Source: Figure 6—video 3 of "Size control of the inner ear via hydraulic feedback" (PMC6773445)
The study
The authors image the otic vesicle, the closed, fluid-filled epithelium that becomes the inner ear, in living zebrafish embryos, and ask what sets its size and shape. They combine imaging with puncture, drugs and a mathematical model.

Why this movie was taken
It is part of the tests of the actomyosin cytoskeleton. A Tg(actb2:myl12.1-eGFP) embryo, in which green reports myosin II, was treated at 25 hours post-fertilization (hpf) with cytochalasin D, which inhibits actin dynamics (100 µM in the caption; the methods describe injection into the cardiac chamber). Confocal; three panels show orthogonal slices through one vesicle, with thin crosshairs; the top right is empty. The large dark space is the lumen. Thick red lines, two in the top-left panel and one in the bottom-left, mark dimensions at the start. Axes are not labelled. The clock appears to be hours:minutes hpf, 25:00 to 25:18; the caption says 1 min per frame for 30 min. Scale bar 20 µm.

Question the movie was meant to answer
Do myosin II signal and the vesicle's dimensions change under cytochalasin D, and if so, where and along which axes?

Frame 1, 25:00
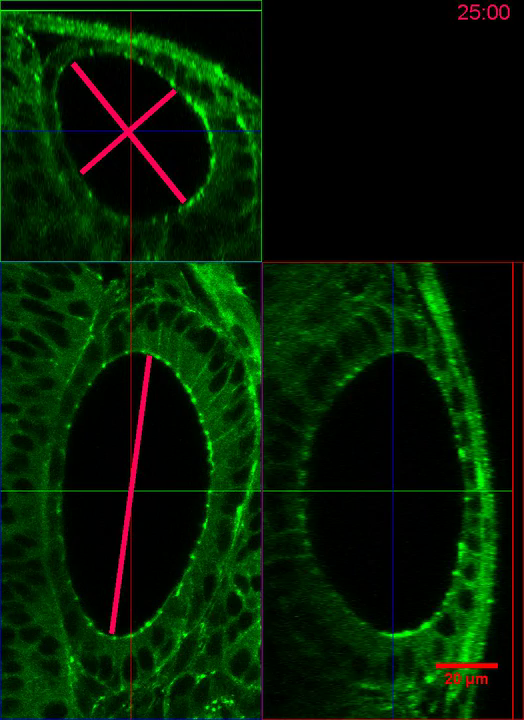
The otic vesicle is a single-layered epithelium wrapped around a fluid-filled lumen, with the cells' apical faces turned inward. In other work this lumen is pressurized (reviewed in PMC10903447), and the wall resists through its stiffness and actomyosin tension. Myosin II generates that tension by pulling on actin filaments, so cytochalasin D, which caps growing filament ends and disrupts the network, tests whether the cortex helps set the vesicle's shape as well as its size.

The hindbrain, with its elongated nuclei, flanks the medial wall, and skin covers the vesicle dorsally and laterally. The marks therefore probably follow the embryo's axes: anteroposterior in the bottom-left (frontal) slice, and dorsoventral (longer) and mediolateral (shorter) in the top-left (transverse) slice; the bottom-right slice is roughly sagittal. The lumen starts about 91 µm long, 57 µm dorsoventrally and 41 µm mediolaterally. It is not spherical, so pressure alone cannot explain its form; uneven wall mechanics or neighbouring tissues may constrain it.

Myosin is polarized: Myl12.1-eGFP sits in regularly spaced puncta along the lumen, probably apical junctions, with fainter signal in the cytoplasm and on some lateral membranes, and none in nuclei. Tall, columnar cells line parts of the ends, and thinner wall faces the hindbrain and skin. No drug effect can be judged yet, since there is no pre-treatment frame.

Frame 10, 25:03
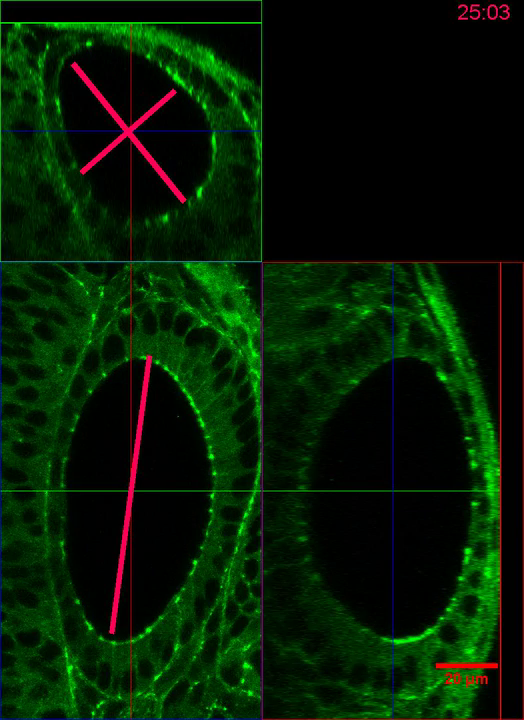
The vesicle is nearly the same shape after three minutes, though its lumen may be starting to widen across the short axes. In the transverse slice it gains about 2 µm dorsoventrally (57 to 59 µm) and 2-3 µm mediolaterally, and its cross-section rises by roughly 5-7%, while the anteroposterior axis stays near 91 µm. The dorsolateral wall under the skin has moved outward, whereas the deep, ventral side has moved little. A softened wall yielding to lumen pressure would do this, but the embryo has also shifted in the stack, so the widening is tentative.

Myosin II remains in apical puncta, including a bright, nearly continuous arc at one pole, so the actomyosin cortex has not been lost wholesale. The deep puncta look fainter than the superficial ones, but deeper tissue also images more dimly. Basal outlines of the epithelium, especially beside the hindbrain, stand out more clearly and some lateral membranes less so, which the shifted plane could explain without myosin relocating.

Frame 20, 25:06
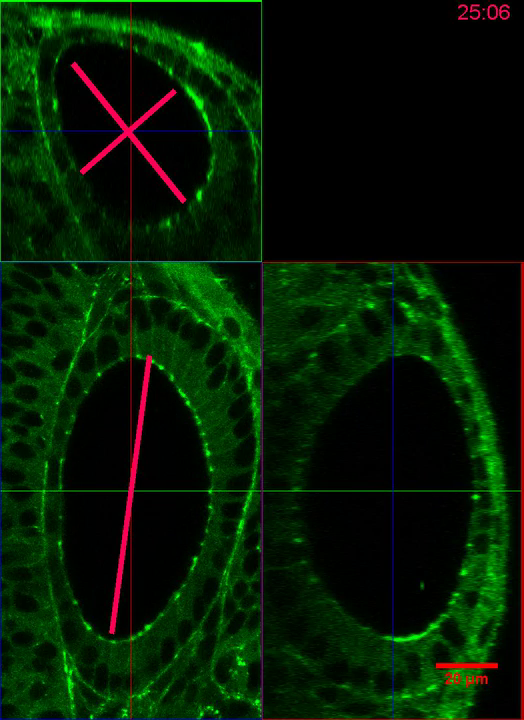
The vesicle is probably lengthening slowly along its dorsoventral axis six minutes in. In the transverse slice that axis now reads about 60-64 µm against 57 µm at the start, and the cross-section is about a tenth larger. The mediolateral width near 43 µm and the anteroposterior length near 90 µm have not grown in this interval. The lumen remains smooth and convex. A wall slowly giving way to lumen pressure would do this; the step from 25:03 is only a few micrometres, so the cumulative change is more convincing than this step alone.

Myosin II still marks the apical surface as puncta, so enough actin probably survives, or the myosin is stably enough bound, to keep it there. The dorsolateral wall shows a brighter apical stretch in the transverse slice, while the sagittal slice shows fewer puncta on that wall. Patchy reorganization could do this, but the slices disagree and neighbouring nuclei have changed, so a new plane through the cells explains it equally well. The bright arc at one pole is almost unchanged since 25:00. A small myosin-positive speck now shows in the lumen near that pole, perhaps shed material.

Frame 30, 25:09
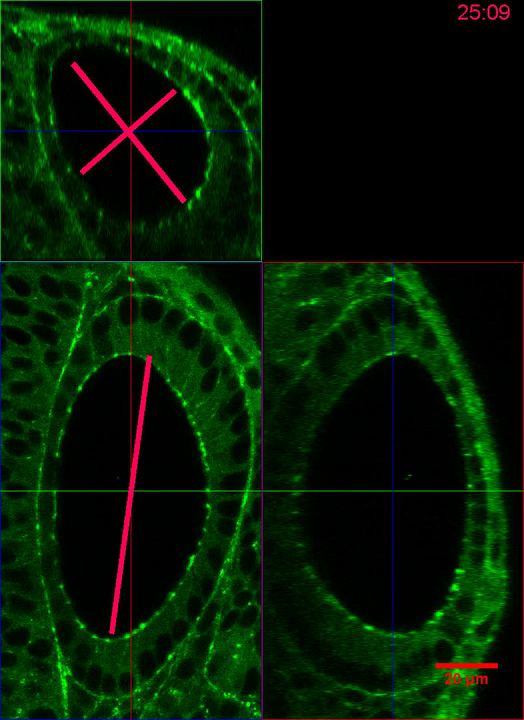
The dorsoventral lengthening pauses here: the axis reads about 60-63 µm, as at 25:06 and still several micrometres above its start, and the transverse cross-section is unchanged. The lumen is smooth and convex, about 91 µm long. The medial and lateral walls have moved medially together by 1-2 µm, so the organ has drifted. Pressure and wall resistance may be nearly balanced for now, although a pause this short is within the error of a shifting section.

Myosin II also remains apical, spaced as puncta around most of the lumen. The bright, continuous arc at one pole, present and steady since 25:00, is now a row of separate puncta at about half its intensity. The arc therefore did not arise during the movie; its loss could be cortical weakening, but the drift has moved the cut sideways and different nuclei lie beside it, so a new plane through that pole is at least as likely. Basal outlines trace longer arcs around both ends, again fitting a new section. Lasting loss of apical myosin is still not evident. Small specks lie in the lumen again, at a new place.

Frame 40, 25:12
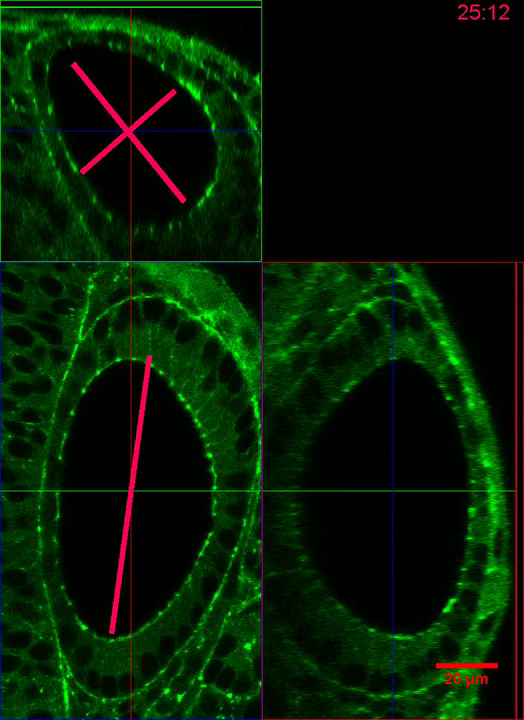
The vesicle is lengthening dorsoventrally again at twelve minutes. In the transverse slice that axis reaches about 64-68 µm, some 8-9 µm above its start, and the cross-section has grown by nearly a fifth overall. Mediolateral width stays near 43 µm and the anteroposterior axis is slightly shorter, near 89 µm. Pressure acting on a relaxing wall would probably enlarge the cross-section this way. The stack has been repositioned, but a shift of a few micrometres along so long an ellipsoid changes its mid-section too little to explain this. The lateral wall has a faint corner at mid-length, where taller cells meet thinner wall, perhaps a local yielding.

Apical myosin II persists as puncta at close to its starting brightness. Medial puncta are clearer in the transverse slice, so their earlier fading was probably due to depth or plane rather than drug-induced loss. In the sagittal slice, puncta near one pole stay dimmer than at the start while a bright streak appears on the nearby dorsolateral wall, which does not establish net redistribution of myosin. The wall is therefore changing shape before apical myosin clearly falls.

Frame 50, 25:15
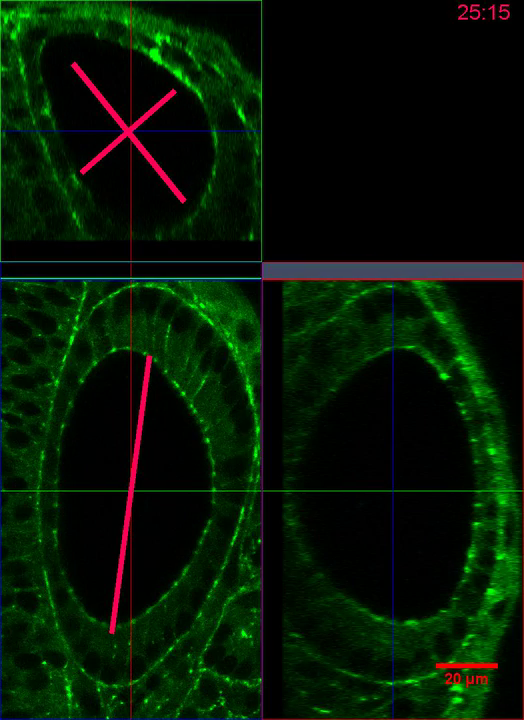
The vesicle keeps yielding along its dorsoventral axis, which now reads about 70 µm against 57 µm at the start; mediolateral width is about 46 µm. The transverse cross-section is between a fifth and nearly a third larger than at 25:00, whereas the anteroposterior axis has shortened slightly, to about 87 µm. Lumen pressure pushing on a weakened cortex would probably reshape the vesicle this way. The stack was repositioned and ends just beneath the dim ventral wall, so the exact depth there is uncertain, but opposite walls have parted rather than drifted together. The lateral-wall corner of 25:12 has softened and is still faintly visible.

Apical myosin II persists, but its puncta are about a quarter dimmer than at 25:00. Hindbrain signal has fallen too, by nearly a fifth, so much of the dimming may be bleaching or poorer light collection rather than myosin loss. Against this trend, a bright, nearly continuous apical band lines part of the dorsolateral wall, and another focus slightly indents the lumen. Local cortical clumping is possible, as are junctions cut lengthwise.

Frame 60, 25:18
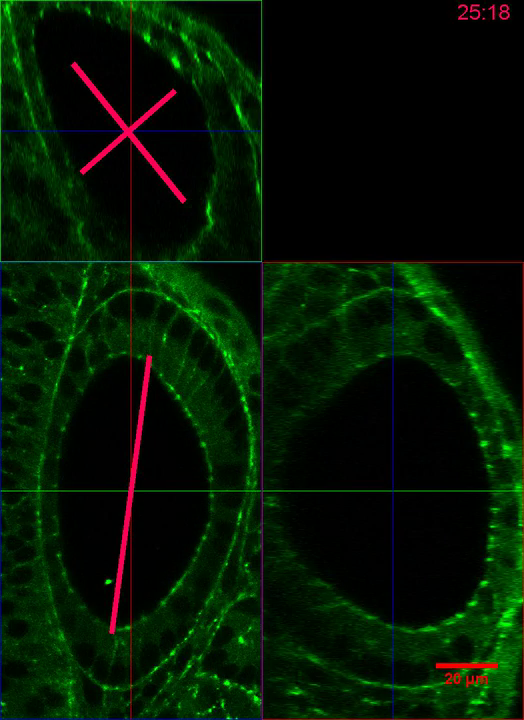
The vesicle makes its largest change here, expanding mainly dorsoventrally. That axis grows from about 70 to 84 µm in three minutes and overshoots its starting mark at both ends, while mediolateral width reaches roughly 46-51 µm and the anteroposterior axis stays near 87 µm. The transverse cross-section is now about half again its starting size. Lumen pressure on a wall with less cortical tension would probably do this; thin wall on the flanks and thick wall at the ends could make even a uniform loss of tension show up in one direction. Embryo movement during the stack could stretch depth, but nuclei are not correspondingly elongated, which argues against it as the whole explanation. The jump is abrupt and the deep edge dim, so its exact size is uncertain.

Apical myosin II puncta persist but dim further in the transverse slice, to about half their starting brightness, while hindbrain signal hardly falls in this interval. The sagittal slice shows no further fall, so the loss is partial and uneven; stretching the apical surface could itself dilute myosin. A few bright clumps remain dorsolaterally and a streak marks the ventrolateral wall. The indenting focus is gone from its slice. A myosin-positive speck in the lumen may be shed apical material.

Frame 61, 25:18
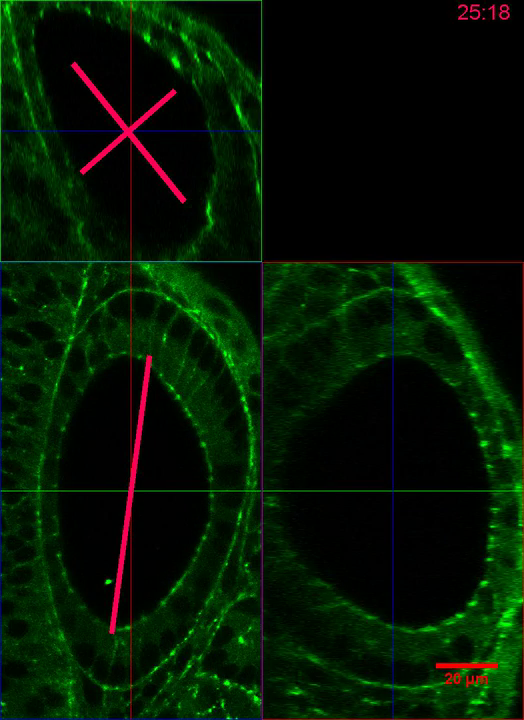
The vesicle shows no further change here: the clock still reads 25:18, and the wall, nuclei, myosin puncta and luminal speck all match, so this is a held final frame. It cannot show whether the expansion has stopped or would have continued.

The end state fits a lumen whose pressure has probably pushed out a weakened wall, mainly dorsoventrally. In the transverse slice the lumen overshoots both ends of the longer mark by a wide margin and the shorter mark by much less, whereas the anteroposterior axis, about 87 µm, falls just short of its 90 µm mark. Myosin II remains in apical puncta, dimmer than at the start, so the cortex is at most partly disrupted; because cytochalasin D acts on actin, tension could fall while myosin stays in place. Thin flanks beside thicker ends could yield unevenly even under uniform loss of tension, and the movie has no untreated control, so a direction-dependent restraint by actomyosin is not shown.

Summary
The otic vesicle is an epithelium enclosing fluid. Other work shows that the lumen is pressurized (PMC10903447), while wall stiffness and actomyosin tension resist stretching. At 25:00 myosin II lies mainly in apical puncta, probably at cell junctions, and the vesicle is elongated, with tall cells at parts of its ends and thinner flanks. The lumen then lengthens along its dorsoventral axis: about 57 µm at 25:00, 59 at 25:03, 62 at 25:06, a pause at 25:09, 66 at 25:12, 70 at 25:15 and 84 at 25:18. Its transverse cross-section grows by about half. Mediolateral width rises modestly, from about 41 to 46-51 µm, and the anteroposterior axis shortens slightly, from 91 to 87 µm. Apical myosin stays near its starting brightness to 25:12, then dims without disappearing. The likely mechanism is that disrupted actin lowers cortical tension and pressure pushes the wall outward, although neither tension nor pressure was measured.

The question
The movie shows that the vesicle's dimensions change, and along which axis: mostly dorsoventral, little mediolateral, none or slightly negative anteroposterior. The change builds up from the first minutes, with the largest and least certain step at the end. Small shifts of the section are too small to explain it, and nuclei are not stretched along depth as they would be if movement had distorted the stacks. Myosin II changes are less certain: by 25:18 apical signal is down by about a third in the frontal slice and half in the transverse slice, against a fifth to a quarter in hindbrain, so part of the loss may be specific, or dilution over a stretched surface. Naming the axes rests on the positions of hindbrain and skin. With one embryo and no untreated control, the movie cannot show that cytochalasin D caused the expansion or that actomyosin tension is direction-dependent. In companion movies, an unpunctured ear in another embryo, two hours or more older, grew only a few percent in cross-section over about an hour once its section settled, and a vesicle treated at 20 hpf kept nearly the same lumen section for about an hour, so the response may depend on stage. The clock gives seven stacks 3 min apart, whereas the caption gives 1 min per frame for 30 min, so rates are provisional.

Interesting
1. Lumen volume may rise. A cross-section half again larger with only slight shortening implies roughly 40-50% more fluid in 18 min, rather than rounding alone, perhaps because a softer wall permits faster inflow. Confidence is moderate for the direction and low for the amount, since much of it comes in the last stack. Segment lumen and tissue volumes in fast, registered stacks, with vehicle controls and blocked ion transport.

2. The basal myosin-positive outline beside the hindbrain becomes clearer relative to cytoplasm between 25:00 and 25:06, then stays so. Basal actomyosin could be taking load as the apical cortex weakens, or neighbouring tissue could be pressed closer. Confidence is low because the plane changed. Measure basal-to-apical myosin relative to a membrane marker, and test basal tension by laser cutting.

3. Myosin-positive specks lie in the lumen at 25:06, 25:09 and 25:18, at different places, and also in the vesicle treated at 20 hpf. These could be shed apical fragments or cell debris. Their presence is fairly certain, their origin unknown. Track them in 3D with membrane and cell-death markers, before and after treatment.

